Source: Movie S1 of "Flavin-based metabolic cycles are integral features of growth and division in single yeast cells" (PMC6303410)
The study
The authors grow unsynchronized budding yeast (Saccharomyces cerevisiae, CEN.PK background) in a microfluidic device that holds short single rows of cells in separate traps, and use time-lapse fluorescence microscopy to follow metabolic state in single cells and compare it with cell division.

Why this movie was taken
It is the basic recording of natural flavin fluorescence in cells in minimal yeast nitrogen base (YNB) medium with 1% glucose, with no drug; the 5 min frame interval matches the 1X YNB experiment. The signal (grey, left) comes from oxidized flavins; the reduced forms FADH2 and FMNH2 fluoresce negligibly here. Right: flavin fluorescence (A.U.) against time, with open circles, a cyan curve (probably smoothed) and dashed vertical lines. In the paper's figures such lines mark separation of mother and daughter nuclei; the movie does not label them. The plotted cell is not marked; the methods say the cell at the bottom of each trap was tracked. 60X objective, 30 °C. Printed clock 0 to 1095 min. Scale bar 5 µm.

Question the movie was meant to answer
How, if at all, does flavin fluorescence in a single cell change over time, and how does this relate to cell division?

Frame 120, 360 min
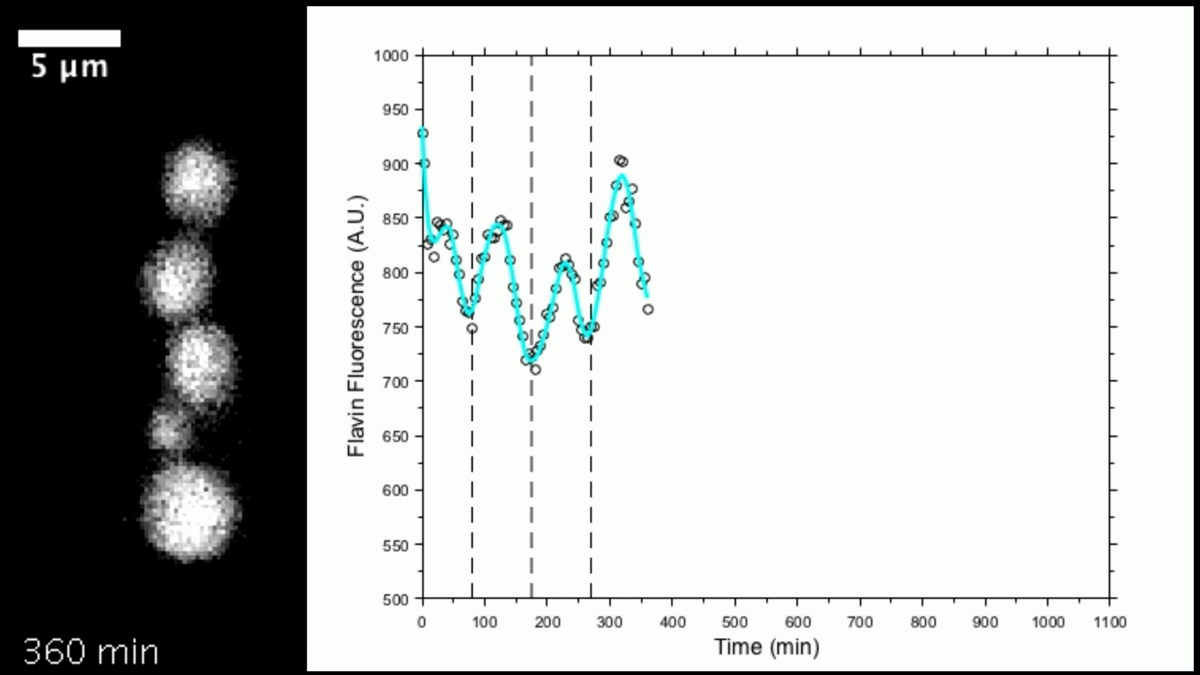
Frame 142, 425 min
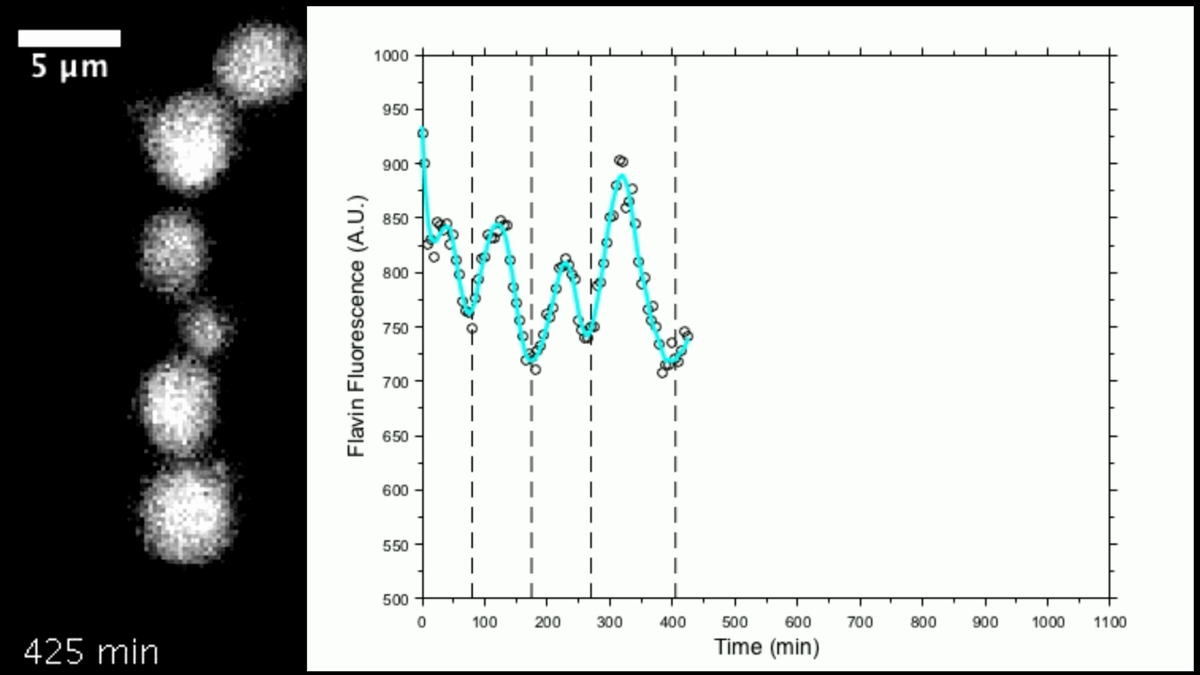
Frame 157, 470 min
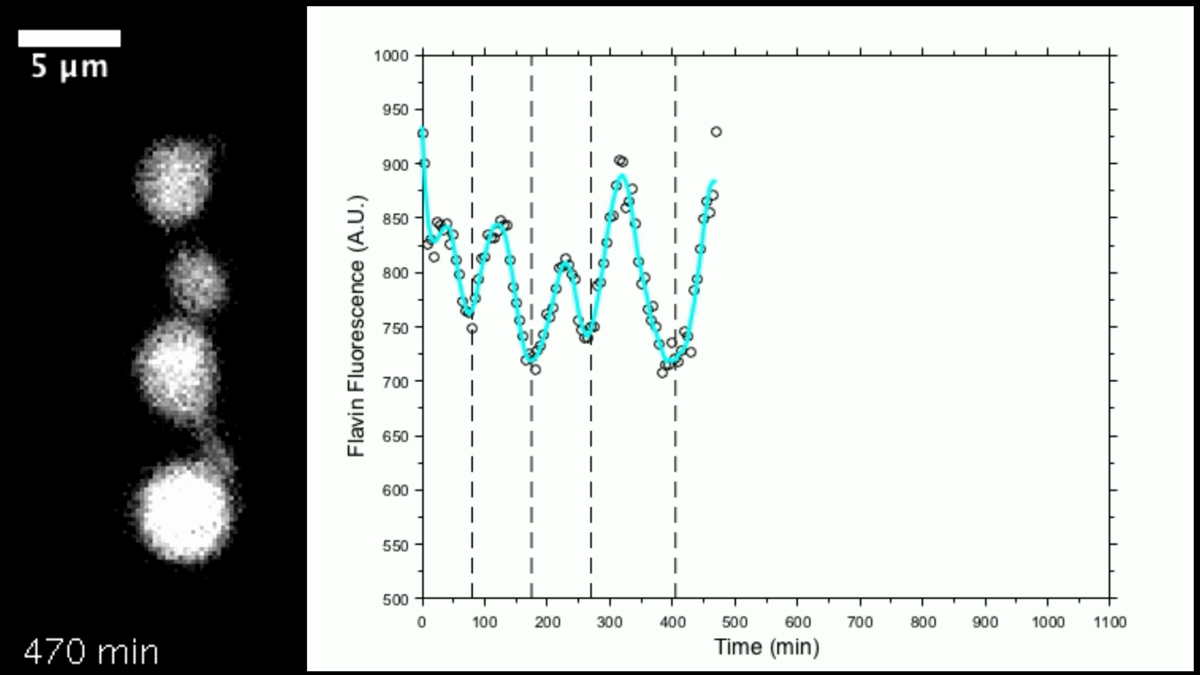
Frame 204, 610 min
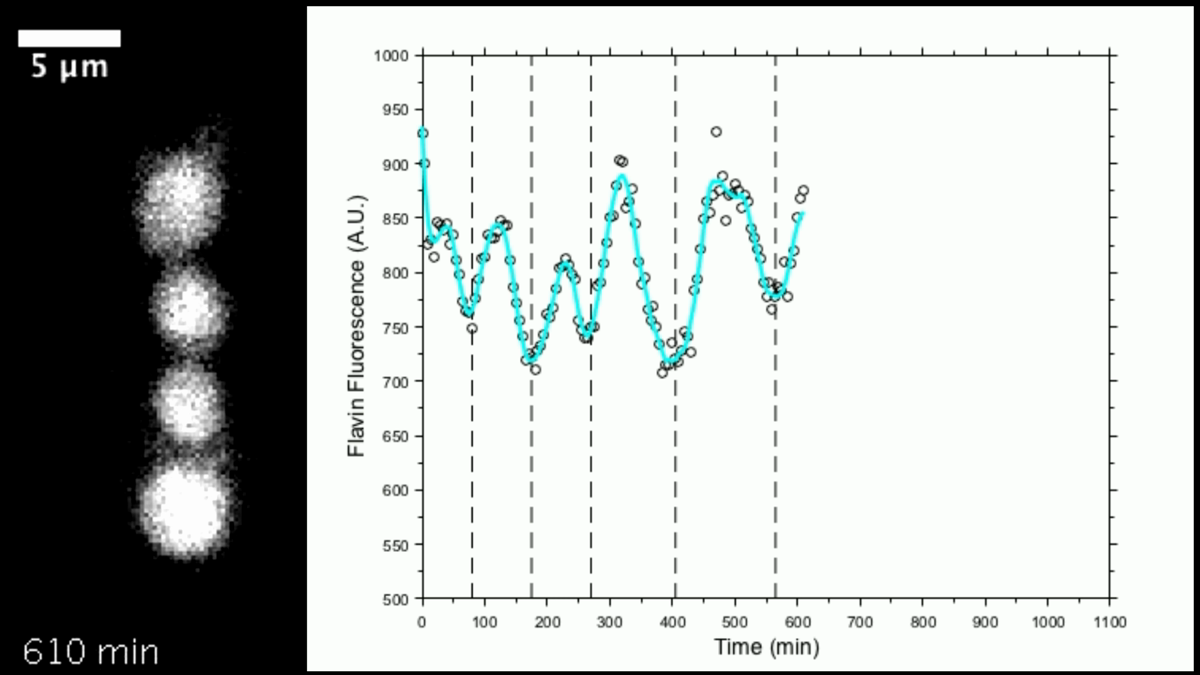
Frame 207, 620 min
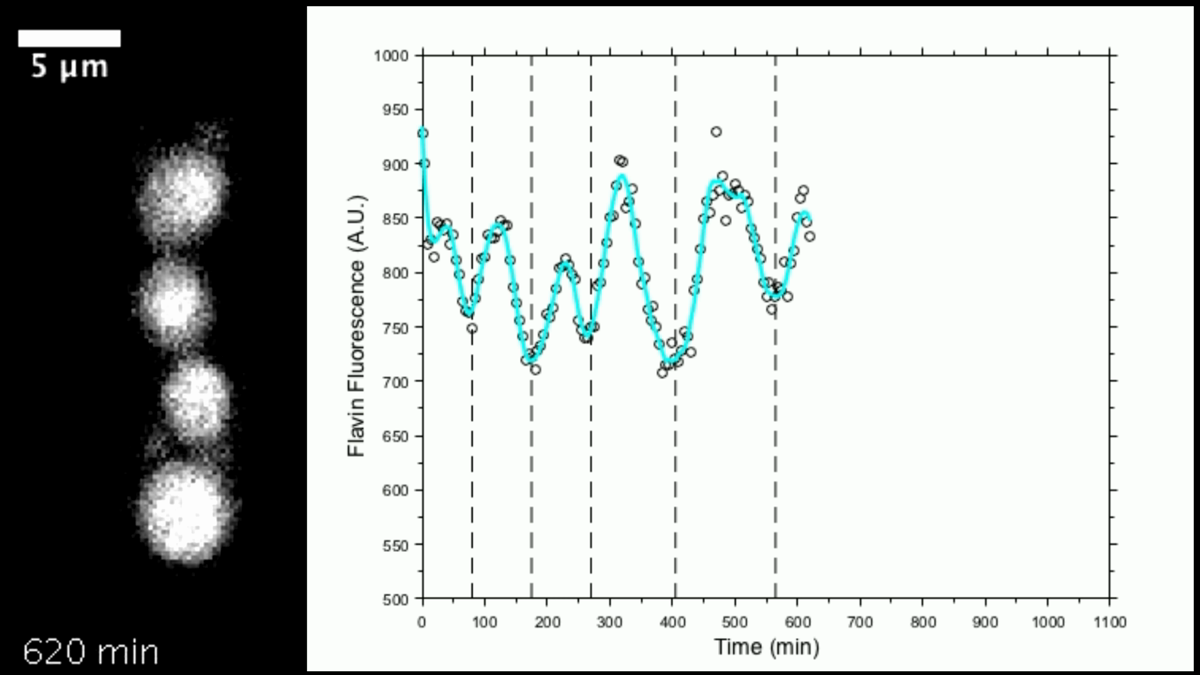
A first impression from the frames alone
When division slows, the flavin state parks at one of two extremes instead of stretching evenly. Seen: in the fifth cycle the signal stays near 850-890 from about 455 to 515 min before budding. In the fourth and eighth cycles it reaches its floor early (about 385 and 905-915 min, roughly 50 min after the bud is first seen) and stays low until the marks at 405 and 930 min. Inference: descent seems to run for a similar time after bud emergence and then waits, as if the metabolic state has two holding points, one in G1 and one before nuclear separation. Uniform stretching of a sine-like oscillator would not give this shape. Either cell-cycle phase holds the metabolic state, or metabolism waits at matching gates.

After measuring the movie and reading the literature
Some flavin waves flatten, without fixed holding points
In one yeast cell the natural flavin glow has clear flat stretches in two of four slow divisions, but also in one of four quick ones, and the falls themselves are longer in slow divisions, so the idea that metabolism waits at two fixed points is not supported.

The tests this idea needs, many aligned cells and a clean arrest with flavin imaging, cannot be run here. What could be tested in one cell over eight divisions came out mostly against it.

Flavin fluorescence rises after division and falls as the next bud grows. The first reader proposed that, when division slows, this state waits at one of two points. I digitised the plotted values and confirmed that they follow the bottom cell (r = 0.95).

Part of the shape is real. In cycle five the signal is level from 455 to 515 min, and in cycle eight from 890 to 945 min. A model with a flat stretch clearly beats a simple wave in both. Cycle four is low from 380 to 430 min but creeps upward, and support is weak. Cycle five has the longest interval before budding, and cycles four and eight the longest budded intervals, judged by eye; a neighbour's bud makes the cycle-five time uncertain.

The rule does not hold. Clear flat stretches occur in two of four long cycles and one of four short ones: cycle seven, only 110 min, has as flat a top, about 100 units lower. Cycle nine is long with no flat stretch. The 95-min cycle three has nearly the fitted low dwell of cycle four. Descents are not constant: they average about 63 min in long cycles and 32 min in short ones, which is closer to stretching, though very scattered. The low state outlasts the nuclear mark in both cycles cited for it. Overlapping circles and correlated noise make my statistics optimistic.

Other movies add little. The cyt1 mutant has one broad top among four cycles, and a low stretch mostly after a mark. Under rapamycin the signal keeps oscillating while division is rare or absent. Published traces are mixed: by eye two of five panels in Fig S3A show a low flat stretch before a mark, but the two clearest long Whi5-nuclear periods show a climb rather than a plateau. The smoothing filter also imposes its own rise time.

The simplest reading is a noisy rhythm tied to events: the paper links peak to Whi5 exit and trough to nuclear separation, so lengthening one phase would stretch the wave unevenly. That is inference; chance flattening remains a strong rival. Takhaveev et al. (PMC9970877) measured metabolic phase against division frequency for NAD(P)H and note persistence without cell-cycle progress. Only dwell length in flavin traces is left as possibly new. Fig S6 and the chemostat papers on phase scaling were not opened.

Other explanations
1. Slow drift, amplitude variation and noise making flat pieces by chance (about 35%). FOR: flat pieces in long (2 of 4) and short (1 of 4) cycles do not separate at this sample size; plateau levels differ (869, 767); amplitude 56-155 A.U.. AGAINST: cycles 5, 7 and 8 fit clearly better with a dwell, though on optimistic statistics.
2. Two true holding points, in G1 and before nuclear separation (about 10%). FOR: cycles 5 and 8, weakly 4; by eye 2 of 5 panels of Fig S3A have a clear low flat stretch before a mark (about 240-335 and 700-870 min). AGAINST: cycle 7; lows outlast the marks in 2 of 2; falls longer in long cycles; the two clearest long Whi5-nuclear periods in Fig S3A show flavin climbing, not parked; several oscillations per division under rapamycin.
3. Measurement effect (about 5%). The published filter (order 4, length 17) spans 85 min here and 170 min at 10-min sampling; smoothed rise time goes from 15-21 to 30-37 min, so apparent constant slope is suspect. Apparent cell width varies with brightness, so focus or shape is not excluded. AGAINST: flat stretches are in the circles, and display saturation does not affect them.

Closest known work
Nearest opened: PMC9970877 (Takhaveev et al. 2023; keyword passages only). Same: single-cell yeast metabolic phase studied against division frequency (NAD(P)H crest and trough, Extended Data Fig. 10a, figure not viewed), and it states from earlier work that NAD(P)H, ATP or flavin oscillations persist in cells not going through the cell cycle, including Cdc20 depletion and alpha-factor. Differs: NAD(P)H across media; no plateau analysis seen. PMC6303410 (source, opened): peak and trough tied to cell-cycle events, but no dwell analysis found. What is left as new: only plateau length per cell-cycle phase in flavin traces, here in 8 cycles of one cell. PMC2776973 and PMC2935372 (abstract openings only): population-level lengthening of one metabolic phase, and single-cell reporters of metabolic phase. Recalled, not tested: unequal scaling of oxygen-consumption phases with growth rate in chemostats (Slavov and Botstein; Burnetti et al.); the ids I tried were not available. This gap could make the idea already known.

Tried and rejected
Constant descent after budding: came out against (10-80 min, longer in long cycles). Constant rise: on the smoothed curve it follows the sampling interval; in the circles 21-54 min. Plateaus only in slow divisions: against, cycle 7. Low state ends at nuclear separation: against in cycles 4 and 8. Saturated display as cause: rejected, plotted values are flat. Plotted cell not the bottom cell: rejected. Not run: dwell fit on Movie S4; digitising Fig S3A (image not available in the sandbox), so that figure was read by eye.

